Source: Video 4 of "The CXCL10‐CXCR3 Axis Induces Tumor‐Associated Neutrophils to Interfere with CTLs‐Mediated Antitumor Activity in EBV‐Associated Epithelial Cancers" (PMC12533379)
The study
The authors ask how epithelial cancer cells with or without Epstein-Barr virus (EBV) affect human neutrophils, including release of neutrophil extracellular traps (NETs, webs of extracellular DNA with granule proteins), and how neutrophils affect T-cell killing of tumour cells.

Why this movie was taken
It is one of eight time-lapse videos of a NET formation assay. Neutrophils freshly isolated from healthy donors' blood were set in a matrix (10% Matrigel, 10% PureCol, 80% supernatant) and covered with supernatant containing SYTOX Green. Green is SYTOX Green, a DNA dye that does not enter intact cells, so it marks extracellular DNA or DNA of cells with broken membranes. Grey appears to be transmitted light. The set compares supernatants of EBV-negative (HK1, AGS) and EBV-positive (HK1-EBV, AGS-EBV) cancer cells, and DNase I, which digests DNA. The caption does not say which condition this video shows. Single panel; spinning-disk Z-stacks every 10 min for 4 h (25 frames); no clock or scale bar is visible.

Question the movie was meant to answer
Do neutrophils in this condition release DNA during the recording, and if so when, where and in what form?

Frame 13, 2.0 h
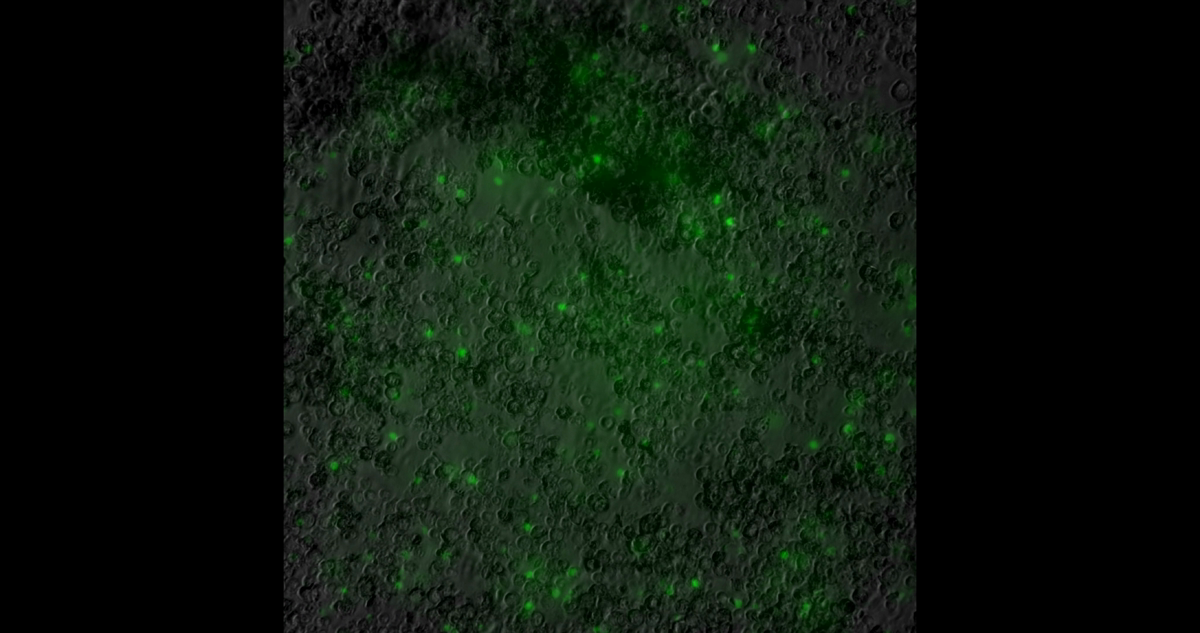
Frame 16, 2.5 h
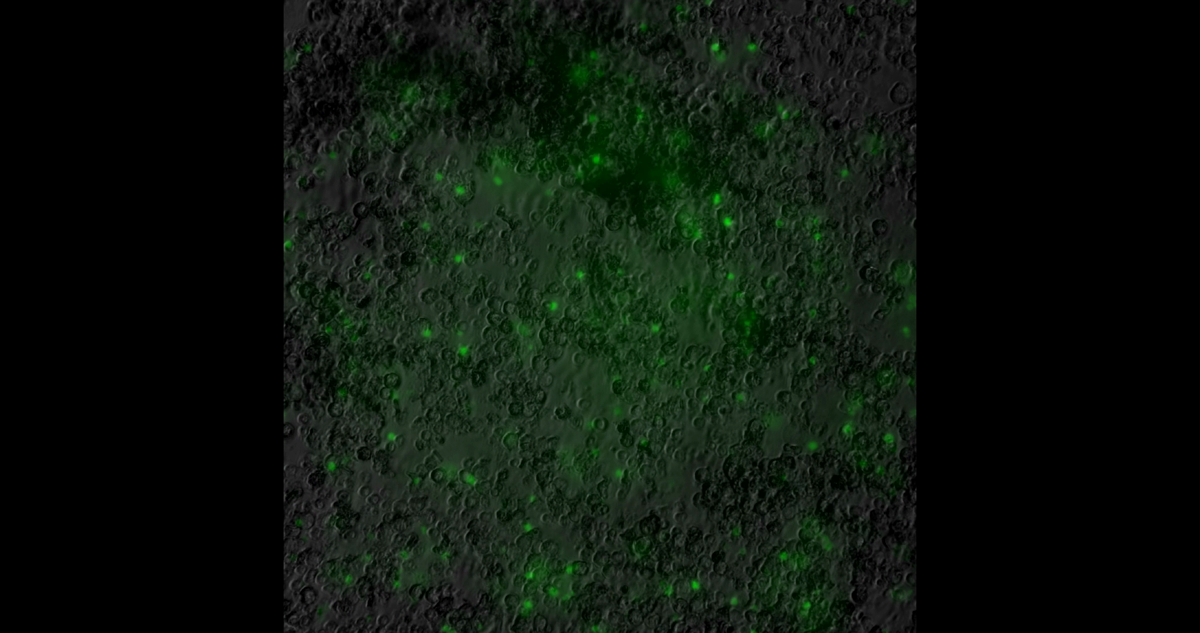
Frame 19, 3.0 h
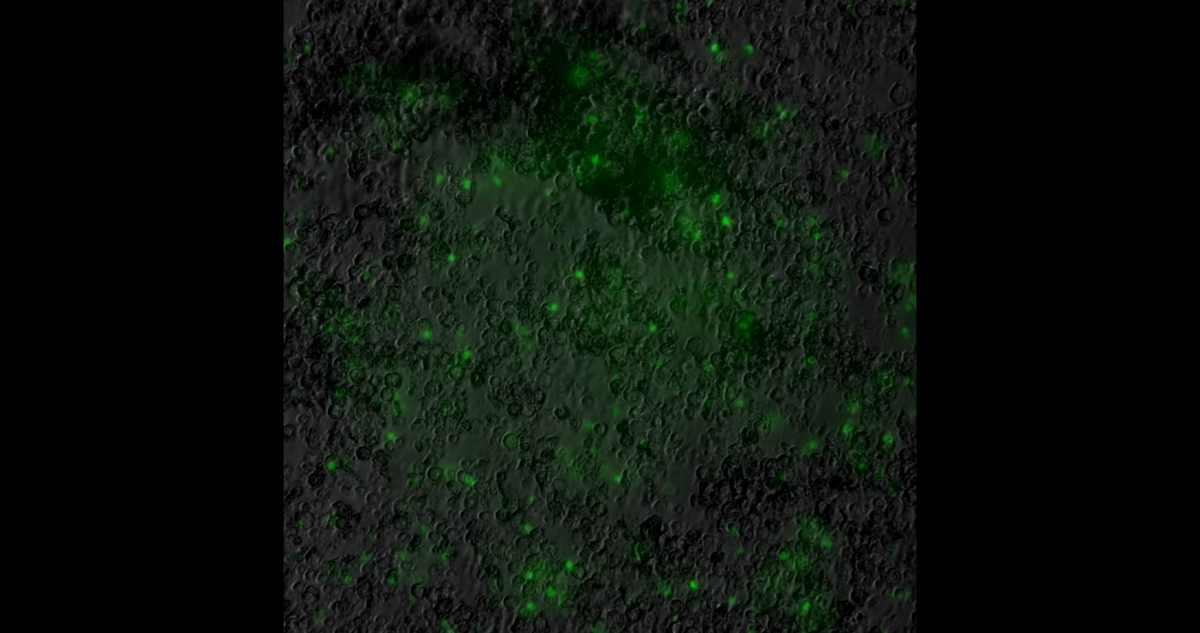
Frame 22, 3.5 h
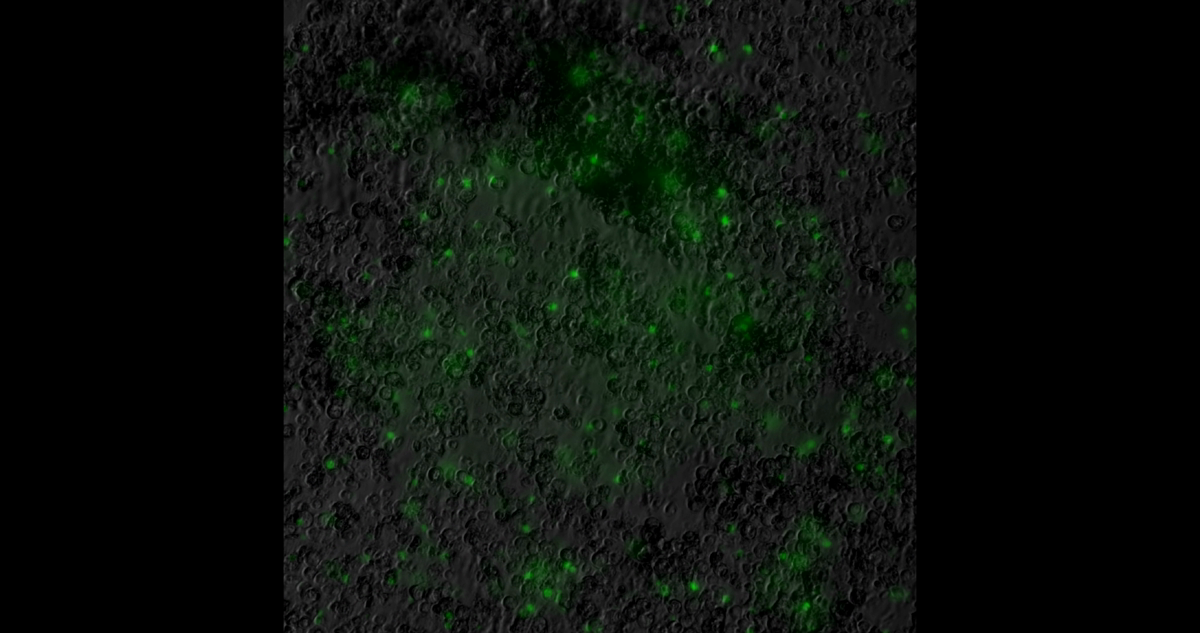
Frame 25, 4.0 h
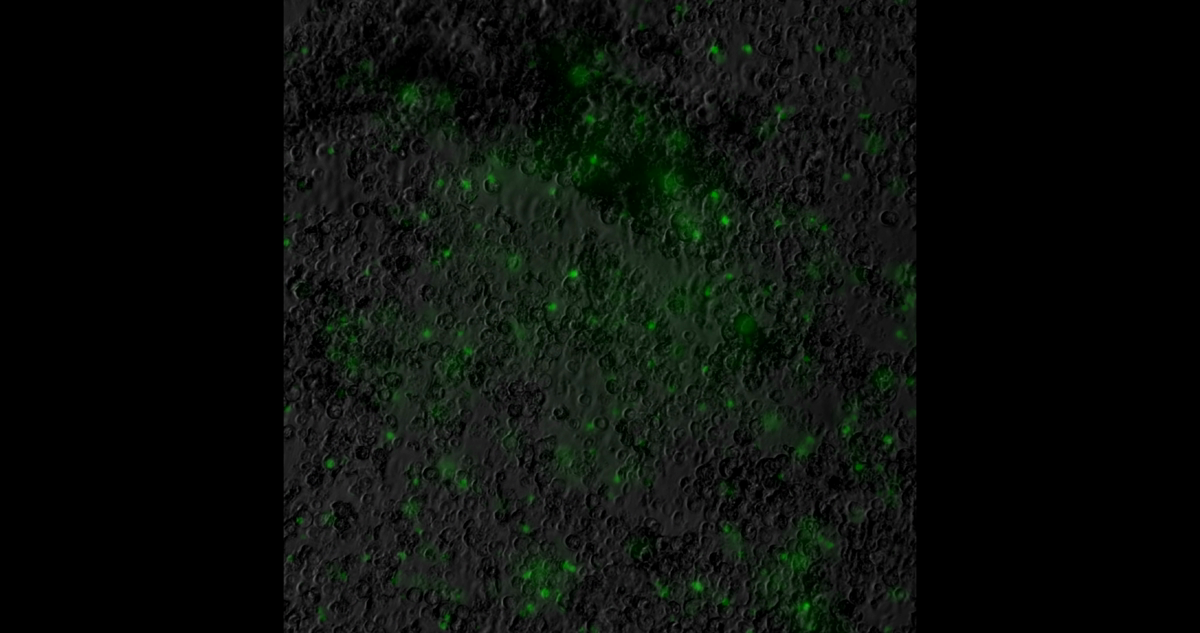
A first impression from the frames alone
Nuclear lobes merge into a cell-filling disc after the dye has already entered. Frames and earlier notes: a short row of stained beads becomes two lobes in a halo, then an even disc with a sharp outline by 4.0 h. Its peak falls while its total staining is about conserved. Knowledge: in classical NET formation, lobes merge and chromatin swells before the plasma membrane bursts. Inference: here the order looks reversed, so the membrane may leak early while chromatin keeps loosening, or a necrotic nucleus may swell passively. The DNA stays in the cell for at least the last half hour rather than spilling out.

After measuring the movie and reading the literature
A few stained neutrophil nuclei blur into discs
In one crowded spot, and a handful of cells in sister movies, DNA already lit by a dye that intact cells exclude changes from compact or lobed to an even, cell-sized disc, so the cell may have leaked before its DNA loosened, but overlap of cells or focus is not fully excluded.

The tests that would settle this cannot be run: there is no membrane marker, no permeant DNA dye and no raw Z-stack, and transmitted light does not show one cell outline around the target. In Video 5, one of the sister movies, the focus control came out against the reading.

A neutrophil nucleus is a chain of lobes. In textbook NET formation chromatin swells to fill the cell and the membrane bursts last (PMC6138659). SYTOX stains only DNA it can reach, so a nucleus stained while lobed and only later even would suggest leakage first.

In Video 4 the described change in the stain is real. Two bright spots in a halo give way to an even disc; internal variation falls from 0.53 to 0.12 and the peak from 97 (frame 18) to 61, with total signal flat from frame 19 but rising before that. The spots do not merge: they stay about 9 px apart and equally narrow while fading. Other spots keep a median 94% of contrast and only 3% fell further than the brighter lobe, so field-wide defocus or bleaching is excluded.

Much speaks against a single cell. The bead row is longer than a cell, a bead outside the disc also fades, and the lobes are a small part of the signal. A blurred earlier frame fits the disc nearly as well.

Across five movies, 9 of 86 final discs passed a strict compact-then-disc test, about four convincingly by eye; 53 were already full-size when first seen, as the classical order predicts. The best independent cell is Video 1 (819,483): focus there was steady, and its peak rose as the stain spread, which blur would not do. But its total tripled, so slow dye loading of an already loosened nucleus remains possible. Of five examples I first picked by eye, two passed the strict test.

The paper's passages describe NET extrusion and DNase sensitivity, not this order. Fig. S3A, the figure of these videos, could not be opened. Leak-first death is already known: ionomycin makes neutrophil membranes porous before DNA leaks (PMC5423591).

I therefore keep a narrow claim: a stained, compact-to-disc change is seen in a few cells; that it means leakage first is an inference at about 55% for this cell, and the mechanism is untested.

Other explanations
1) Overlapping cells: a disc cell that stains separately under a fading bead row (30% for the target). For: long bead row, third bead also fades, lobes are a small share of the signal. Against: coincidence in place and timing.
2) Local defocus or axial movement (12% for the target, more in Video 5). For: blurred frame fits nearly as well; discs share one size range, 7-11 px; Video 5 focus control fails. Against: target lobes do not widen before fading; neighbours stay sharp; in Video 1 (819,483) the peak rises 41 to 72 as the stain spreads, which blur would not do.
3) Slow dye loading: low SYTOX first shows dense lobes, and the rest of an already loosened nucleus fills in later. Not excluded; total rises in the target until f19 and in Video 1 throughout. This would remove the 'reversed order'.
4) Classical order, chromatin expanded before dye entry: fits most discs, 53 of 86, not the target on its face.
5) DNase digestion: condition unknown; flat total f19-f25 argues against loss of DNA.

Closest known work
Nearest opened: PMC5423591, live imaging. With ionomycin, neutrophil membranes became porous and nuclei PI-positive within 15 min and DNA then leaked slowly; with PMA nuclear swelling came first; in necrosis or apoptosis DNA stays in the cell. Same: impermeant dye in before DNA spreads. Differs: here the stain stays cell-sized to the end, and the stimulus is supernatant and matrix. Nothing mechanistic is left as new; at most a possible example without added ionophore.
PMC6138659 (opened): lobed chromatin expands until it fills the cell, then membrane ruptures; same shapes, opposite dye order.
PMC5095114 (opened): leukotoxic hypercitrullination by pore-forming or calcium signals.
PMC10626426 (opened): candidalysin gives compact NET-like structures with chromatin expansion.
PMC5670218 (opened): crystal necroptosis with loss of nuclear segmentation; dye order not shown in passages read.
PMC10418979 (opened): fixed-cell stages, nucleus fills the cell before release.
PMC7132277 and PMC8499668 (Thiam) not available; PMC7502743 (opened) gives only that 13 events occur in order. Progressive permeabilisation in Thiam is my recollection, untested.

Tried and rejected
Lobe merging: rejected, spacing constant. Saturation. Field-wide defocus or bleaching in Video 4. My first loose count (14 of 86): several were mis-tracked (e.g. 677,350; 513,262); replaced by strict tracking, 9 of 86. My five hand-picked examples: only 1 of 5 passed the strict test (382,513 in Video 5 and 819,483 in Video 1 are the passes, so 2 of 5; 393,525, 844,482 and 851,504 did not), so they are not used as proof. Transmitted-light outline and blur simulation: inconclusive. Video 3: saturated.

